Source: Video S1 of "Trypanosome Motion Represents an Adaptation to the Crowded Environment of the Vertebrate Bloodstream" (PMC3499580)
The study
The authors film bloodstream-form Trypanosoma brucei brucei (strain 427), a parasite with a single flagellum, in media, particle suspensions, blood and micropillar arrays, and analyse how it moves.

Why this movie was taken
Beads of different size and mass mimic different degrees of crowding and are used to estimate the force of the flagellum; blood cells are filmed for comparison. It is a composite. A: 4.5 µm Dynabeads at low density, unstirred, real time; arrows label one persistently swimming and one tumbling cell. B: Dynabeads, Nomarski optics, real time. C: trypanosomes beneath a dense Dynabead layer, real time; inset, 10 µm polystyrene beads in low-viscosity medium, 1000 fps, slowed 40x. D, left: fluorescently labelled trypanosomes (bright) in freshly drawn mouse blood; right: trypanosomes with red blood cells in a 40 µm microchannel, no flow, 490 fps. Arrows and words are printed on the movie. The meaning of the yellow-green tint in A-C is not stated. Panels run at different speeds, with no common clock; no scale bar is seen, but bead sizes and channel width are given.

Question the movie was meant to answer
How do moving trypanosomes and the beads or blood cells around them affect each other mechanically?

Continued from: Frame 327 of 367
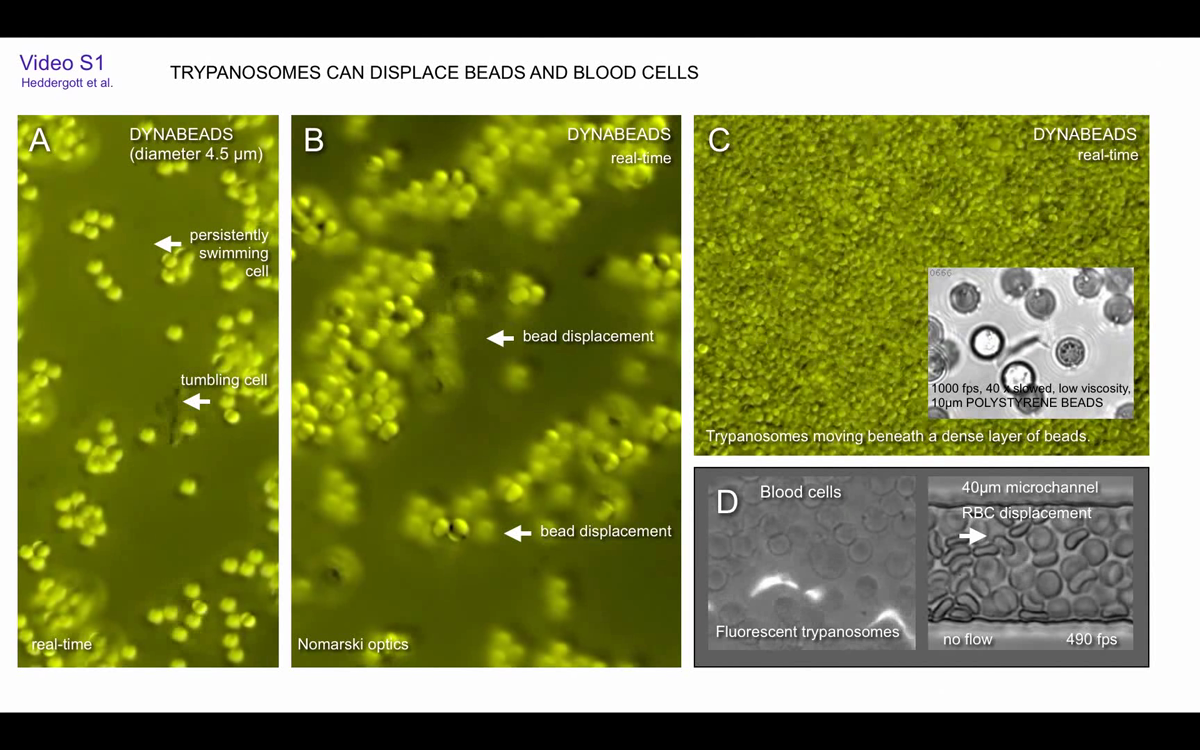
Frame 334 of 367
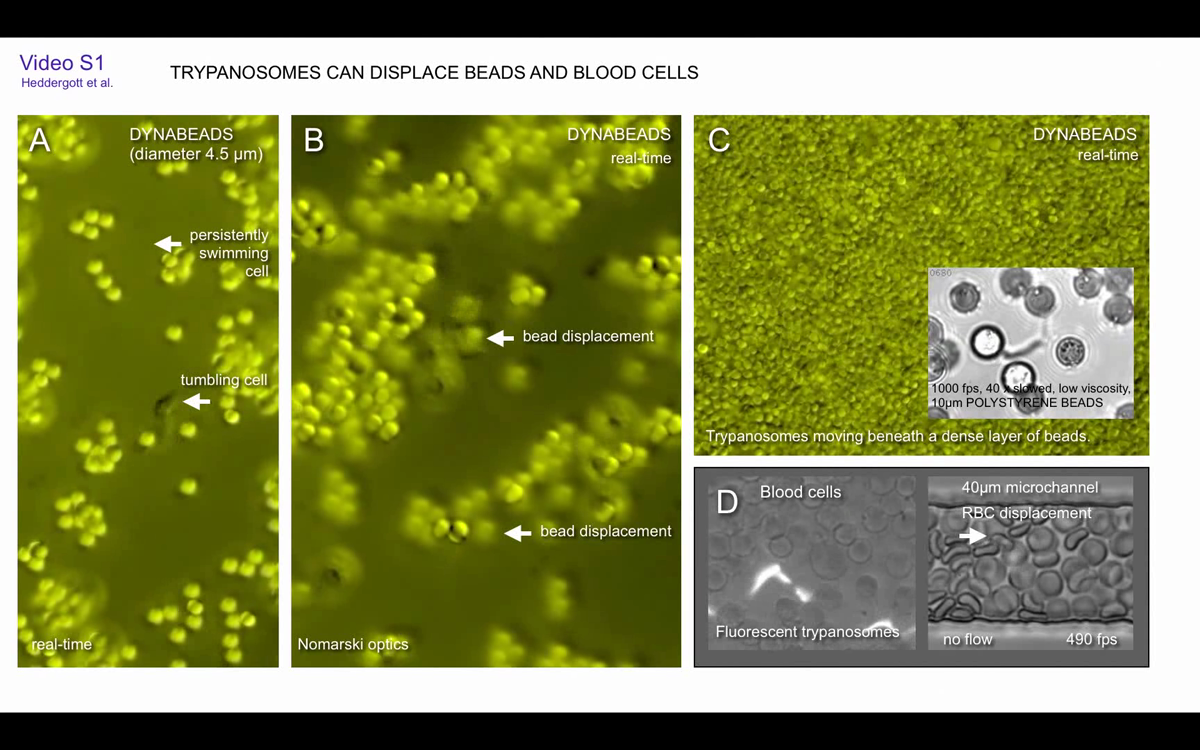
The Nomarski trypanosome's beating displaces the out-of-focus beads at the upper arrow. It shows briefly as a compact dark spot above them, probably a tilted body. Then the blurred column loosens further, and a brighter bead comes to lie at the arrow with a dark trace beneath it. The sharp small cluster nearby holds still, so the push is again local and probably reaches beads at the parasite's own depth. By timing since the restart, this repeats the passage of frames 127-134.

In the inset, over about 14 counts, the dark stretch thins into a curved process as the body bends or tilts out of focus. The upper bead shifts again, and its distance from the right-hand bead grows by somewhat under 1 µm, so small steps are adding up in one direction.

The labelled blood parasite sharpens its arch into a peak with little travel, and neighbouring red cells hold position. The tumbler folds from upright to oblique beside unmoved beads. Microchannel red cells shift modestly; the dense layer, just restarted, shows little net rearrangement yet.

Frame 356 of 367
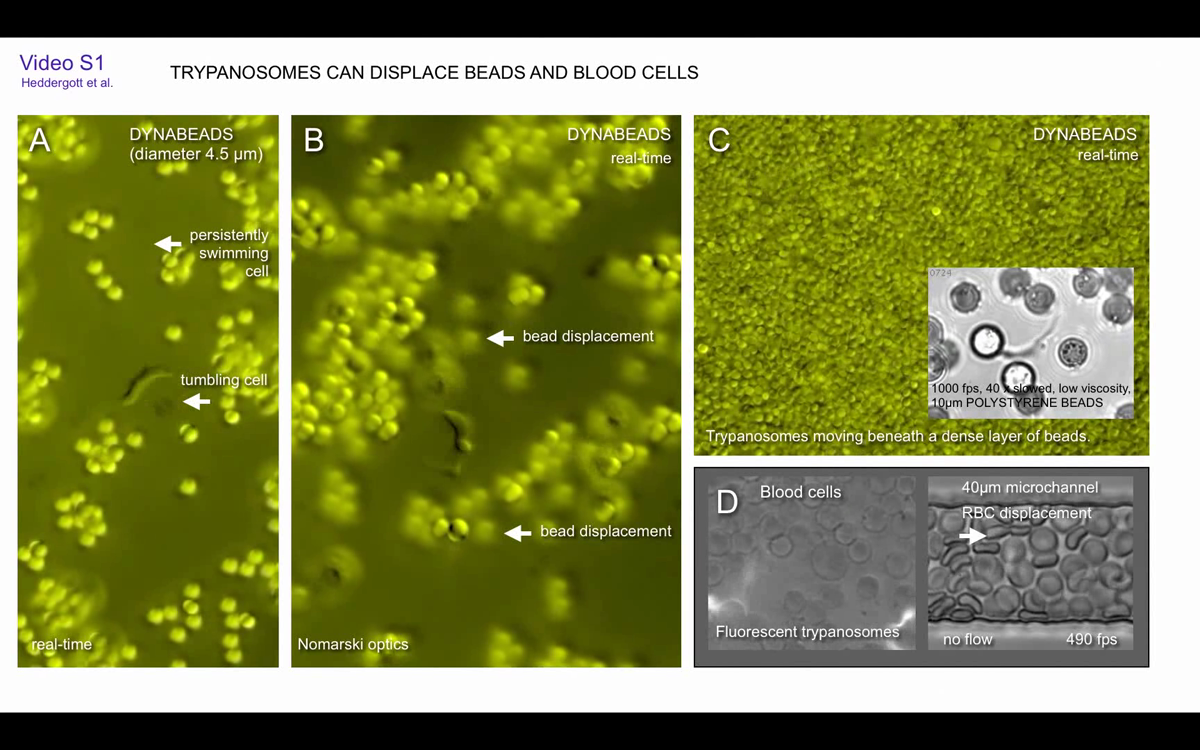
Flagellar beating finally takes the labelled blood parasite away from where it had been bending in place. It opens from its kinked arch into a hooked S and moves about two red-cell diameters to the field's edge, where it dims to a blurred streak as it dives or tilts out of focus. A bright spot there may partly be another labelled cell already at that edge. Red cells beside its path stay put, so here it probably slips past them. The second parasite swings from flat to upright to oblique at its edge.

The Nomarski trypanosome emerges below the upper arrow and stretches into an upright wave in open fluid. The blurred beads it disturbed do not follow, consistent with a push that ends on separation; this is a replay of the passage near frame 156.

In the inset, the dark stretch re-forms as a hook and thins again over 44 counts, about one beat if milliseconds. The upper bead is now shifted against its next neighbour, and the gap to the right-hand bead widens by another 1-1.5 µm.

The tumbler fades, then extends into a long curve, with a bead just below its arrow, as at frame 241. Microchannel red cells repeat earlier turning; patches of the dense layer churn.

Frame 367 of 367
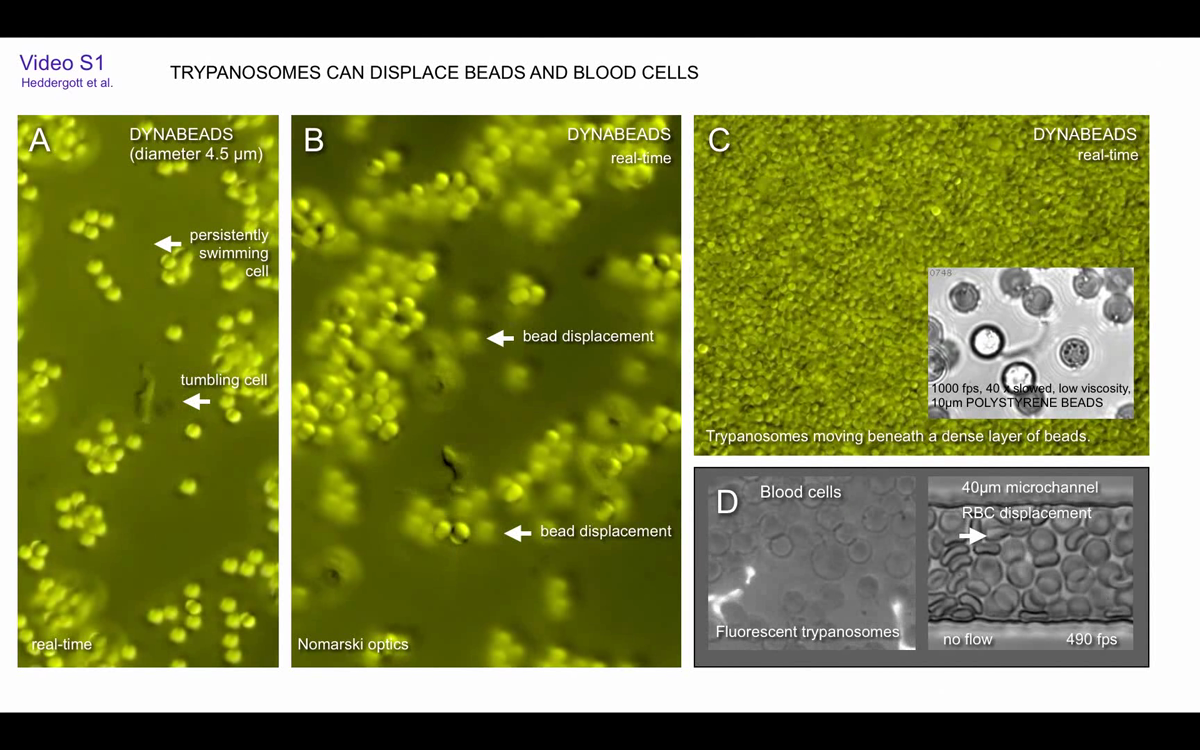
Flagellar beating keeps all the visible parasites bending to the end. In blood, the labelled trypanosome returns from a blur as a bright body at the field's edge, with one arm raised beside a red cell, so after reaching the edge it had only tilted out of focus. The second parasite turns upright.

In the inset, the thin process swings upward and then curves toward the upper bead over about 24 counts, roughly half a beat if milliseconds. The upper and right-hand beads keep their wide spacing, about three quarters of a bead diameter (7-8 µm) more than at frame 206, and do not spring back. The Nomarski trypanosome bends and advances toward the lower small cluster, which is only starting to change. The tumbler shortens, hooks and stretches upright near its start. Patches of the dense layer are still being stirred.

Overall, the movie supports short-range pushing. Small beads are thrown or spread, 10 µm beads are parted step by step, single red cells in blood are moved by up to most of their diameter, and a dense bead layer churns in patches. Parasites also bend around obstacles they do not move.

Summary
Each trypanosome is driven by one flagellum attached along most of its body, so every wave bends the whole cell. Inertia is negligible here, so pushing ends when beating or contact ends. Times are frame numbers. Several clips repeat: the sparse beads restart at 129 and 248, the Nomarski field at 206, the dense layer at 167 and 327, and the microchannel at 260. Frames 1-5 of the sparse beads and microchannel are a preview. Only the inset and the mouse blood run without repeats.

Among sparse beads, a swimmer came down the lane to a tumbling cell (42-73). A bead beside them was thrown about two diameters (64-70), and its partner moved off too (73-97). The Nomarski parasite shifted blurred beads at the upper arrow (118-136), crossed open fluid and went through or beneath a small cluster, which rearranged and stayed so (167-205).

In the inset, one 10 µm bead left its neighbour (50-66). Later, two others parted while the flagellum worked between them (225-367). In mouse blood, a parasite wrapped one red cell and pushed it aside (161-189), then nudged another while bending around a large one that held (230-277). The dense layer churned in several patches at a time.

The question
Mostly answered for movement. Parasites displace small beads, 10 µm beads and single red cells, always at short range. The blood parasite shifted one red cell by about three quarters of its diameter (161-189); microchannel turning is less certain evidence, because the parasite there is not resolved. Beneath the dense layer, about half of the exposed areas lost their bead arrangement during one run (8-166) and a quarter held, so stirring is local; the parasites themselves are hidden. In the reverse direction, a red cell probably redirects a parasite (241-277), but improved swimming is not shown. No force can be read directly, and repeats are not independent examples.

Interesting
1. The inset's upper and right-hand beads kept their spacing until about 225, then parted by about three quarters of a diameter (7-8 µm) by 364, roughly 290 counts (290 ms if milliseconds), in steps near 225-241 and 309-356. Opposite swings did not cancel, so asymmetric beating may ratchet obstacles apart. Fairly sure of the widening and its timing, less of the mechanism. Test: track beads with and without a parasite, or with beating inhibited.

2. The tumbler probably helped throw beads although it did not travel (64-122). Tumbling phases elsewhere include reversed and incomplete waves without arrested beating (PMC4752354), so failed propulsion may not mean weak force. The first throw happened with a swimmer present, so its share is unsure. Test: high-speed tracing of wave direction, with bead displacement measured for tumblers and swimmers.

3. In blood the same parasite pushed small red cells aside but bent around a large one. Perhaps local crowding or adhesion decides which side yields. One parasite, so tentative. Test: three-dimensional tracking among soft, stiffened and tethered red cells.

